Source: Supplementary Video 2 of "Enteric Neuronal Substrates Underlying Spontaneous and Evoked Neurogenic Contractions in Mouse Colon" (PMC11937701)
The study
The authors image calcium in myenteric neurons of whole mouse colon kept alive ex vivo without paralysing drugs, and track tissue movement in the same recordings, during spontaneous and stimulus-evoked contractions.

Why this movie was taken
It is an example of a spontaneous neurogenic contraction, with no stimulus applied. The middle colon of an adult ChAT-GCaMP6f mouse was slit open and pinned flat, mucosa down; proximal (oral) colon is to the left, distal (anal) to the right. Cholinergic neurons express the calcium sensor GCaMP6f (grey, brighter when calcium rises). One widefield panel, 20x lens. Recordings were 2 min at 20 frames per second; whether this file keeps that speed and full length is not stated. The bar under the image appears to mark progress through the movie; there is no clock or scale bar. The tissue can move and cells can leave focus.

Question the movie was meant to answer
How does calcium in individual cholinergic neurons change before, during and after a spontaneous contraction, and how does its timing relate to tissue movement?

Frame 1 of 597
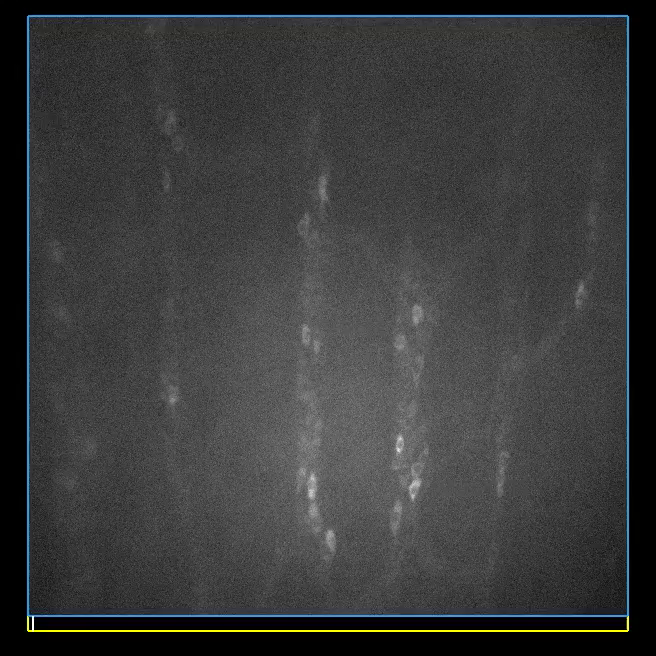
The myenteric plexus lies between the colon's circular and longitudinal muscle layers, and its ganglia run here as narrow, roughly parallel strips around the gut circumference, across the oral-anal axis. Cholinergic neurons in these strips include excitatory motor neurons, which release acetylcholine to contract muscle, ascending and descending interneurons that link ganglia along the gut, and probably some sensory neurons. Each action potential opens voltage-gated calcium channels, so firing raises GCaMP6f fluorescence, which decays more slowly than the spikes themselves. Nitrergic inhibitory motor neurons mostly lack ChAT and should be unseen. Because no paralysing drug is present, muscle can respond to the circuit, and stretch can feed back onto neurons, so the order of calcium rise and movement is the thing to watch.

At this moment the network looks quiet, or at most sparsely active. A few somata in the two central ganglia stand out, several with dim centres consistent with a nucleus that largely excludes the sensor, while most neighbours and the connecting fibre tracts are faint. One frame cannot separate firing from higher sensor expression or better focus in those bright cells. The sharp cell outlines suggest the muscle beneath is not moving quickly, but whether it is relaxed needs later frames.

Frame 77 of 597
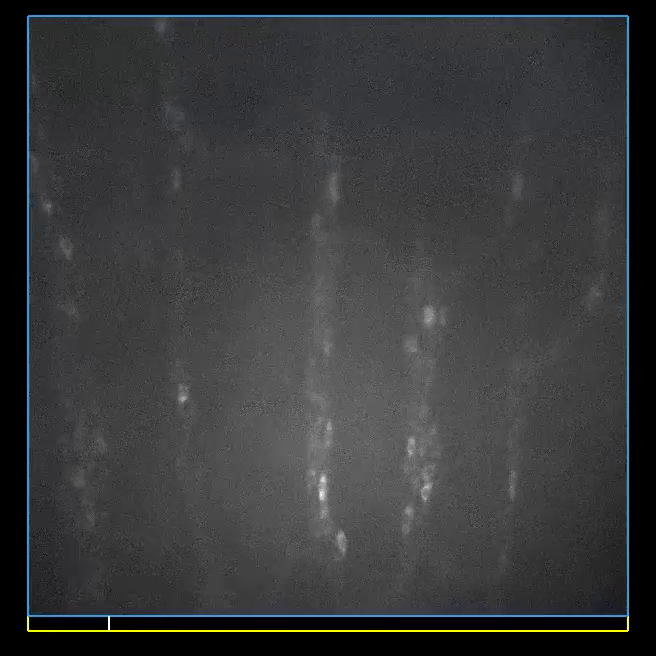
The colon wall begins to move, but its cholinergic neurons show no shared calcium rise that would mark the circuit switching on. The ganglia hold position for most of the interval, then all slip a short way anally near its end. Their spacing and length barely change, so neither muscle layer is visibly shortening here. The tissue is more likely being carried by muscle pulling outside the field, or by slow muscle tone or myogenic activity, than by a local neurogenic contraction.

Before that slip, the wall probably shifts or tilts in depth: ring-like somata in the more anal central ganglion blur while cells in the most oral ganglion and an anal strand become clearer. A few somata beside brighter neighbours in that central ganglion appear and fade, which could be sparse firing, but focus explains it equally well. This early movement could stretch mechanosensitive neurons, yet no network response is visible so far.

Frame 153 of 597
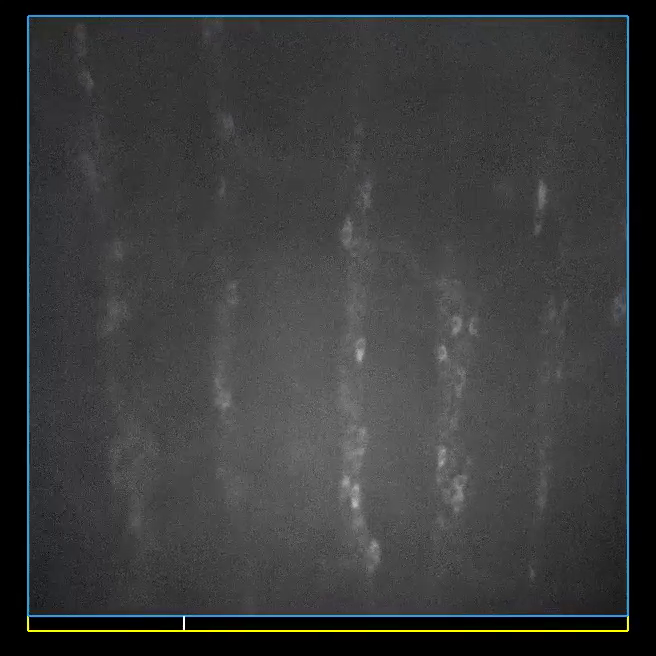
The colon wall rocks and then makes a larger step anally, still without a network-wide calcium rise in its cholinergic neurons. The first anal slip continues to about frame 91, reverses orally until about frame 110, and is followed by a stronger anal step between about frames 113 and 135 that eases back only a little. Rocking of this kind fits phasic muscle contractions.

As the step ends, from about frame 128, the oral strand keeps moving anally while the central ganglia stop, so the tissue between them shortens along the gut by roughly 5 to 12 percent; farther anally spacing shrinks by only about 2 percent. That weakens the passive-carrying explanation I favoured earlier: longitudinal muscle is probably shortening locally on the oral side, although pushing or tilt could contribute. The study's pan-cellular sensor movie shows longitudinal fibres lighting up during a similar anal shift, before circular muscle and neurons do, which supports this reading. Ganglia keep their circumferential length, so circular muscle shows no clear contraction.

One soma midway along the more oral central ganglion brightens about threefold, starting with the step, and stays bright, while most cells around it do not follow. It could be a neuron firing in response to deformation, but focus changes across the field at the same time, so this remains a candidate.

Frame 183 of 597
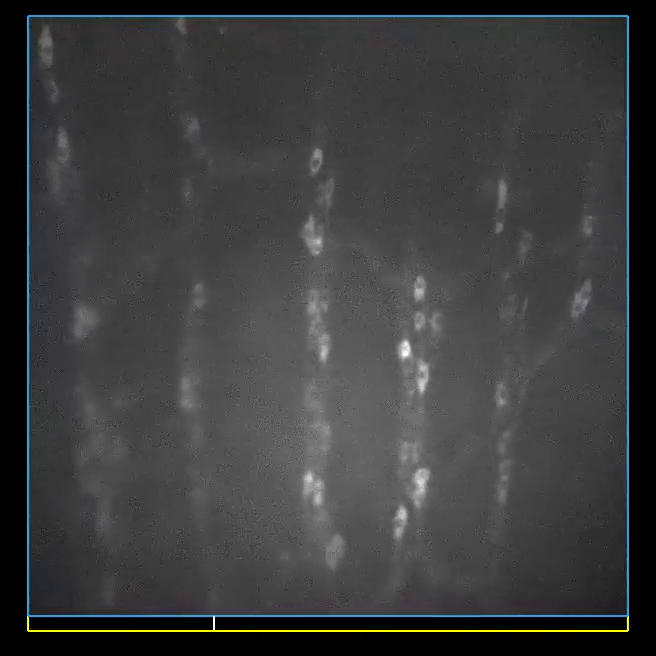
Cholinergic neurons in several ganglia brighten together for the first time, which fits the local circuit being recruited as the colon wall reverses and moves orally. Somata in both central ganglia start to rise around frames 150 to 158, while the wall still drifts slightly anally. Oral movement begins at about frames 160 to 165 and speeds up to frame 183. Cells toward the lower end of the more anal central ganglion join a little later, around frames 158 to 164. That ganglion's summed fluorescence doubles over the interval, and the oral central ganglion's rises by about half.

Firing therefore appears to lead the oral movement by a few frames. A depth shift overlaps with this, and a few cells blur or fade, but refocusing alone would not double the light summed over a whole ganglion, so much of the calcium rise is probably real. The brightest soma rises most steeply and reaches the display ceiling by about frame 180, so its later changes are hidden.

All ganglia travel orally almost equally, so muscle oral to this field may pull them, perhaps through ascending excitatory pathways. From about frame 176 both central ganglia also begin to shorten around the circumference, by 1 to 2 percent by frame 183. That could be the start of local circular contraction, though tilt could mimic it.

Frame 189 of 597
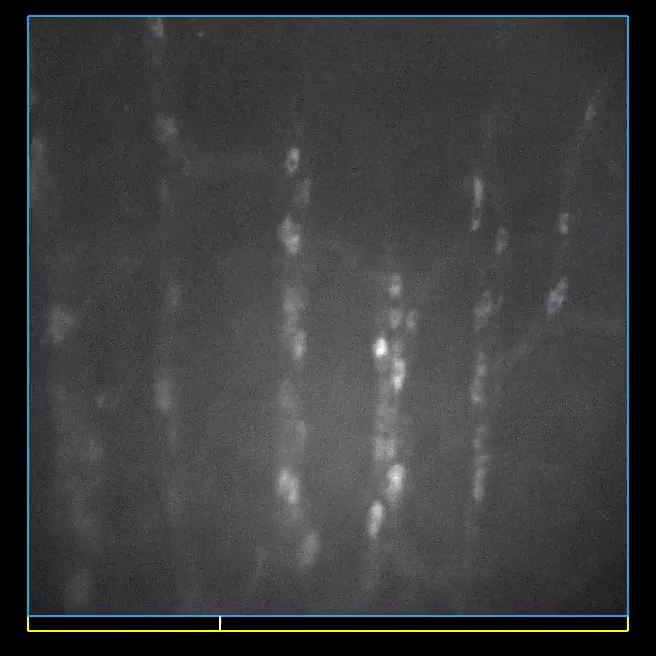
The colon wall is pulled orally faster, and calcium in the cholinergic neurons is still climbing, so neural activity and movement now grow together. The more anal central ganglion gains roughly another quarter in summed fluorescence, which fits continued or increasing firing rather than slow decay of an earlier burst. The brightest soma is at the display ceiling, so its steady look cannot show whether it still rises; the bright neurons around it have not reached the ceiling and strengthen.

Every ganglion travels almost the same distance and spacing along the gut hardly changes, which fits a pull from muscle oral to the field. Both central ganglia shorten around the circumference by a further half to one and a half percent, so a modest local circular contraction may accompany that pull.

Oral ganglia lose detail while some cells in the anal strands emerge, and rings smear into filled shapes, which a tilting wall explains. The haze that strengthens between somata could be defocused cell bodies as well as active neurites.

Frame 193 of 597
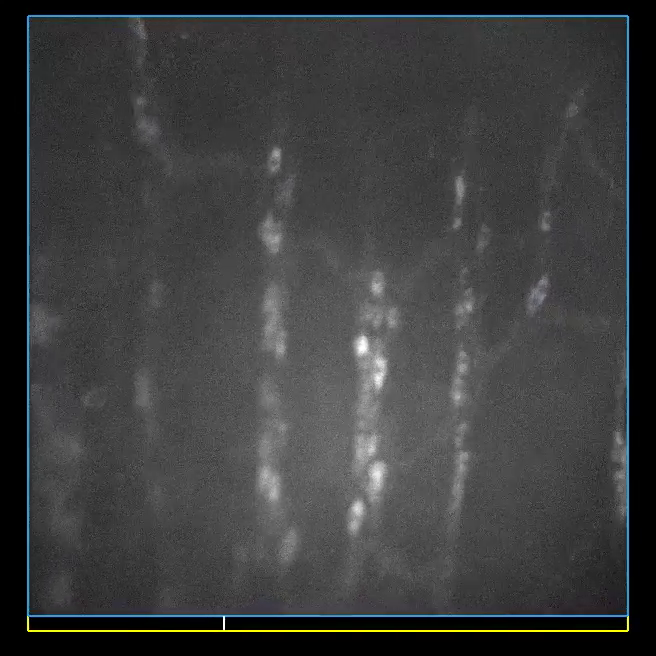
The colon wall is pulled orally faster still, and the cholinergic neurons keep gaining calcium as it accelerates. Summed fluorescence of the more anal central ganglion rises by about a further 15 percent, and the oral central ganglion also brightens slightly. The quickening pull therefore has a matching calcium increase, which fits excitatory drive building as muscle force grows; which drives which cannot be told here, since muscle carries no visible signal.

Ganglia from the oral side to the anal strands travel almost the same distance, so the tissue between them is not shortening along the gut. Around the circumference the ganglia change by less than one percent, too little to show a local circular contraction in this interval alone.

The next anal strand starts to brighten clearly, well after the central ganglia did. Somata and connecting fibres there also become more distinct, so later recruitment and better focus probably both contribute. A further anal ganglion is carried into view with several visible somata; without its earlier baseline, its brightness cannot be read as recruitment.

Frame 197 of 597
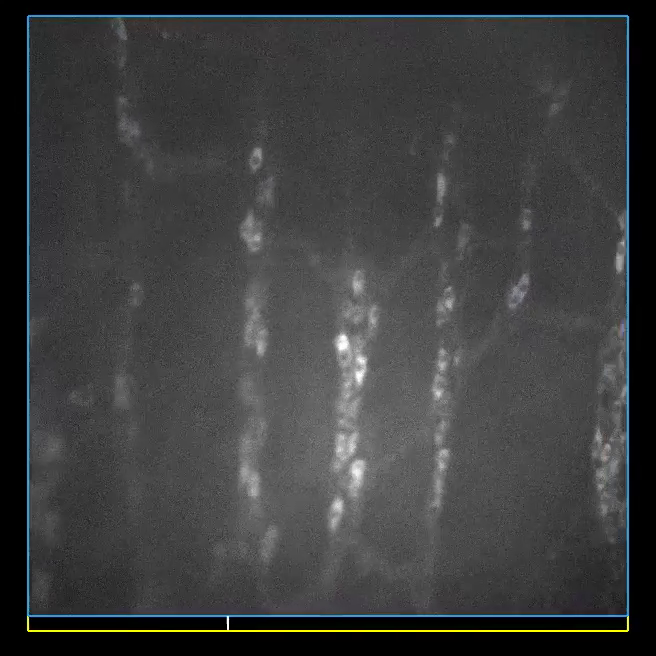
The colon wall moves orally at its fastest, and the cholinergic neurons of the more anal central ganglion still gain a little calcium, by about 7 percent in summed fluorescence. The oral central ganglion no longer rises, while the next anal strand continues to brighten by about a fifth, so activity may be building later toward the anal side, although focus improves there too.

Every ganglion travels almost the same distance, with a slight drift along the circumference, and spacing hardly changes. Muscle oral to this field may therefore be carrying the tissue. The ganglia shorten around the circumference by well under one percent here.

Somata sharpen across the anal half of the field, and many regain dim nuclei inside bright cytoplasm, which fits the wall moving back toward focus. In the more anal central ganglion, the haze I attributed to possibly active neurites partly resolves into cell bodies, so much of it was probably defocused somata. The brightest neuron stays filled, but it is at the display ceiling, so its fill says little about nuclear calcium.

The ganglion arriving anally contains many closely packed somata, but entry into view cannot show that they were recruited.

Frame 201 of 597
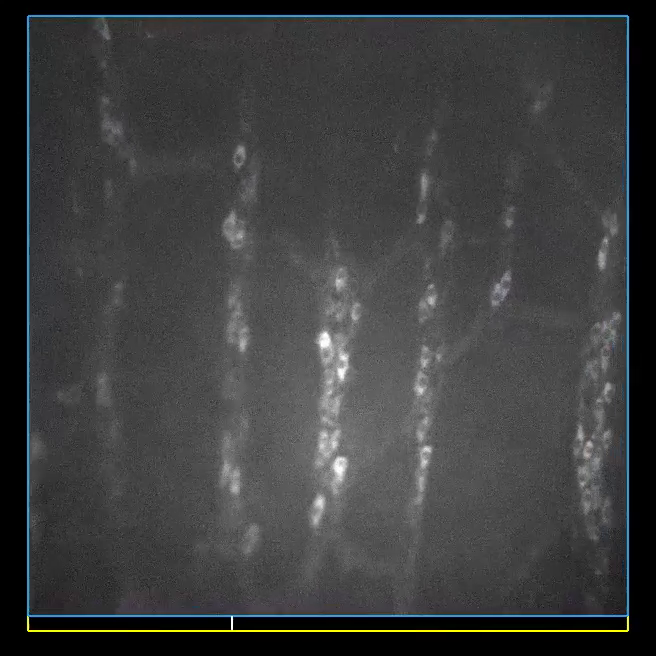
The colon wall is still being drawn orally, just past its fastest, and the local cholinergic neurons are close to their calcium maximum. Summed fluorescence in the more anal central ganglion rises by only about 4 percent, whereas the next anal strand gains more and the oral central ganglion slips back slightly. The ganglia cover almost equal distances and spacing changes by half a percent at most, so muscle force oral to the field remains a likely cause, with little local shortening in this interval.

In the more anal central ganglion, the brightest soma stays filled while cells around it show clearer dim nuclei. It is clipped at the display ceiling, so its filled look need not mean calcium or sensor in the nucleus. The real duration of this interval is unknown; at the recorded rate it would be about 0.2 seconds, shorter than the roughly 0.55 second half-decay of GCaMP6f transients in mouse colon cholinergic neurons (PMC8365335), so a halt in firing would not yet show.

The ganglion arriving anally now shows many ring-shaped somata of fairly similar brightness, and none flares as it enters.

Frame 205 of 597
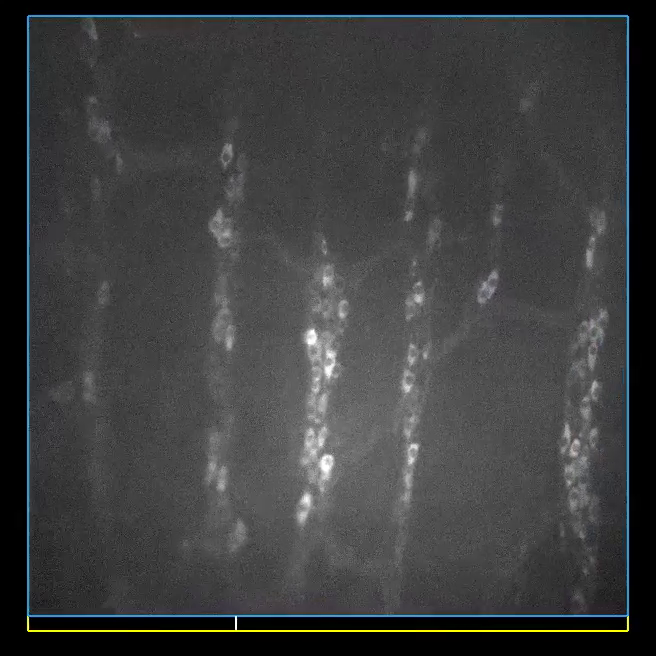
The pull on the colon wall starts to weaken: the tissue is still drawn orally, but about a quarter more slowly than just before. The cholinergic neurons have not yet declined with it. Summed fluorescence in the more anal central ganglion and in the next anal strand still creeps up by about 6 to 8 percent, while the oral central ganglion fades a little. Neural calcium therefore keeps building after the fastest movement, so the slowing is not explained by an early end to local cholinergic activity; opposing force from the anal side or stretch of the tissue could cause it.

Ganglia from the most oral to the most anal move almost the same distance, and they keep their spacing and length to within about half a percent.

Neurons in the more anal central ganglion resolve further into rings with dim nuclei, and the most anal ganglion sharpens too, so better focus adds to the apparent brightening of single cells. The brightest soma, the elongated neuron near it and the ring-shaped neuron near the lower end all reach the display ceiling, so further rises in them would be hidden.

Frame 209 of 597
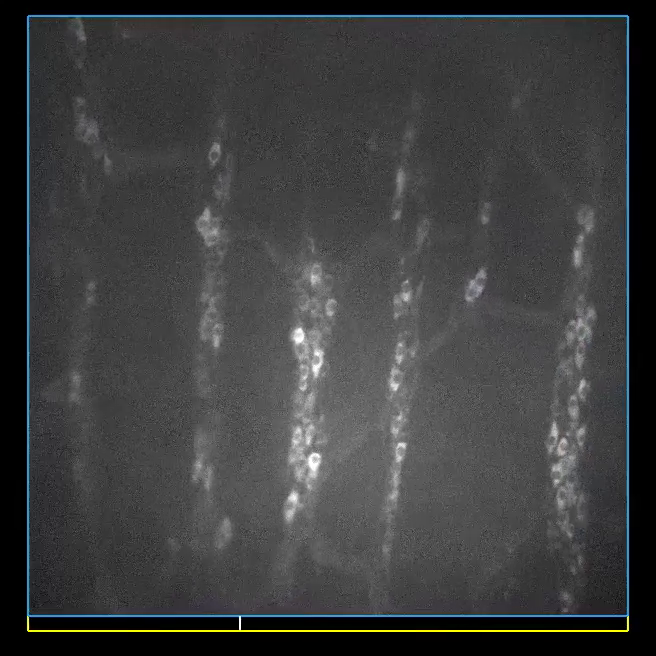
Calcium in the cholinergic neurons reaches its plateau while the colon wall is still being drawn orally, at the slower pace it has now adopted. Summed fluorescence of the more anal central ganglion peaks at about frame 207, more than three times its level before recruitment, and the next anal strand levels off at about the same time. The peak comes after the fastest movement, so activity here does not simply mirror the speed of the wall.

Ganglia from the most oral to the most anal again cover almost the same distance, drifting slightly along the circumference, and their spacing and length hold in this interval. The local muscle therefore still appears to be largely carried.

In the more anal central ganglion the brightest soma stays filled at the display ceiling, while a strong neuron near the lower end shows its dim nucleus more clearly. The oral central ganglion is already below its own maximum near frame 193. Its movement into dimmer light and uneven focus explain part of that, but an earlier decline there is possible.

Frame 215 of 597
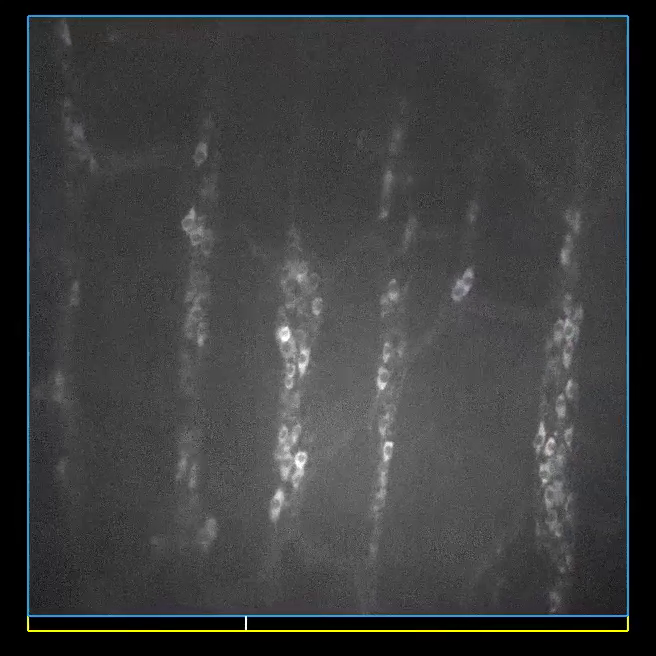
The pull on the colon wall weakens further, to about three quarters of its recent speed, and calcium in the cholinergic neurons begins to fall. Summed fluorescence of both central ganglia drops by about 10 percent, whereas the next anal strand holds, so any decline starts unevenly along the gut. Oral ganglia travel slightly farther than anal ones, and the tissue along the gut lengthens by about 1 percent. The anal side is thus being held back or pulled first, which fits passive stretch or yielding longitudinal muscle better than local longitudinal shortening.

In the more anal central ganglion, the brightest soma is still at the display ceiling but shows a slightly dimmer centre, and the bright neurons below it and near the lower end soften. Its upper cells blur into a patch and mid-ganglion somata thin out, whereas a ring-shaped neuron in the next anal strand stays bright. Early calcium decay as firing slows fits the loss of summed light, although a depth shift shapes how individual cells look. No neuron is newly recruited.

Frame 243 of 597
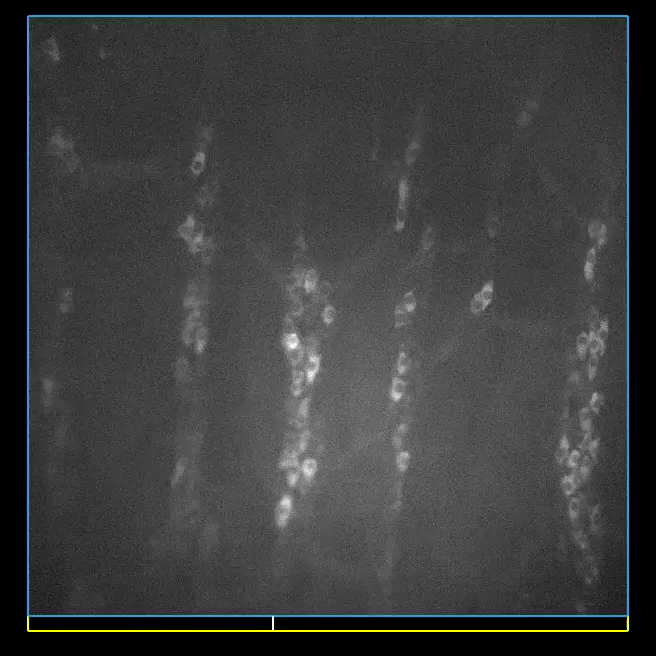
The colon wall stops moving orally and turns back anally, so the force drawing it orally is probably fading or being overtaken by force from the anal side. The anal side turns first, around frame 225, then the more anal central ganglion at about frame 228 and the oral one at about frame 232. The ganglia consequently spread apart along the gut by roughly 7 to 9 percent, while they shorten around the circumference by only about 1 percent. The local tissue is therefore lengthening lengthwise, through passive stretch or longitudinal relaxation. Contraction beyond the anal edge could be pulling it, as could elastic recoil.

The neurons show no shared burst at the reversal. Somata blur together, worst near frame 234, then regain outlines by frame 243, which points to a depth excursion and explains a transient dip in brightness. Once focus returns, the more anal central ganglion is still about a fifth below its peak near frame 207, so calcium has probably fallen partway, yet it remains far above the level before recruitment. Stretch could excite mechanosensitive neurons, but no such response is evident yet.

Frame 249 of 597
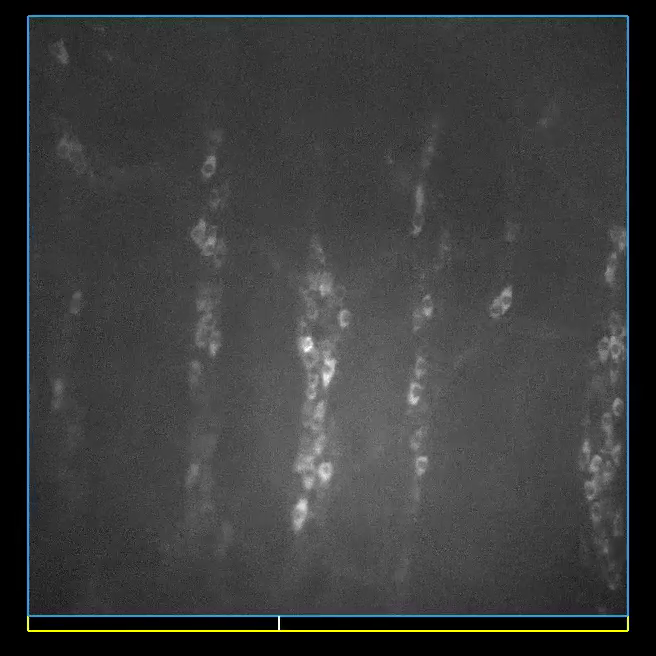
The colon wall keeps returning anally and stretching lengthwise, which suggests that the local longitudinal muscle is yielding rather than contracting. Displacement rises across the field, with the most anal ganglion travelling about twice as far as the most oral strand, so the ganglia spread by roughly another 2 percent along the gut. This gradient fits a pull from the anal side, either active contraction beyond the field or recoil of tissue stretched during the oral excursion. The ganglia keep their length around the circumference, so circular muscle still shows no clear shortening.

The cholinergic neurons show no shared calcium rise as the stretch grows, so a local mechanosensory response remains undetected. The brightest soma stays strong, as do the neurons near its ganglion's lower end. Dim nuclei become clearer in several cells, including in the oral central ganglion, while some fibre tracts fade; a depth shift explains this mixture better than changed firing.

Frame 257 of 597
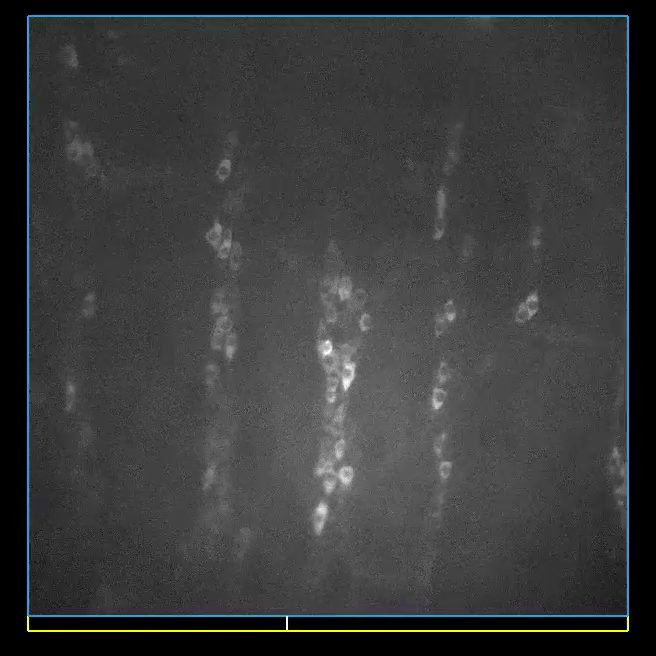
The colon wall keeps returning anally at a fairly even pace, and the local tissue is still lengthening along the gut, so the force drawing it anally has not yet given way. Displacement again rises from oral to anal, with the anal strands moving about twice as far as the most oral one. That adds roughly 3 percent to the spacing between ganglia and carries the most anal ganglion largely out of view. Local longitudinal muscle is probably yielding to contraction or recoil beyond the anal edge. Ganglion length is unchanged, so circular muscle here shows no measurable shortening.

The cholinergic neurons show no shared calcium rise despite the accumulating stretch. The brightest soma holds its signal, while the elongated neuron just below it becomes stronger and more sharply ringed. It could be responding to stretch, but rings sharpen in several neighbours too, so better focus explains much of this. With the most anal ganglion leaving, any activity there can no longer be followed.

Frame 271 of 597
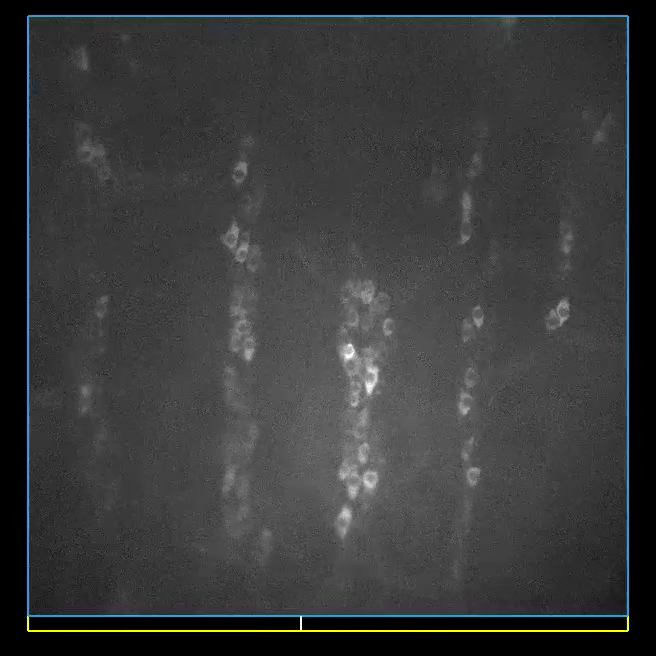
The colon wall is still being drawn anally and lengthening along the gut, so the pull from the anal side persists, although the motion slows over the last few frames. The anal strands travel about twice as far as the most oral one, adding about 3 percent to ganglion spacing, or about 15 percent since the reversal. Spacing is now about 18 percent greater than at frame 1, so elastic recoil toward the starting state cannot explain it; contraction beyond the anal edge, with local longitudinal muscle relaxed or passively stretched, fits better. The whole tissue drifts slightly along the circumference, but the ganglia keep their length, so local circular muscle shows no clear contraction.

The cholinergic neurons again show no shared calcium rise, but their signal is sustained at more than twice the level before recruitment. The brightest soma and the elongated neuron below it stay strong, but the latter does not climb with further stretch, which weakens it as a stretch responder. Neurons near that ganglion's lower end dim slightly, perhaps from calcium decay, though they also soften, so defocus remains possible.

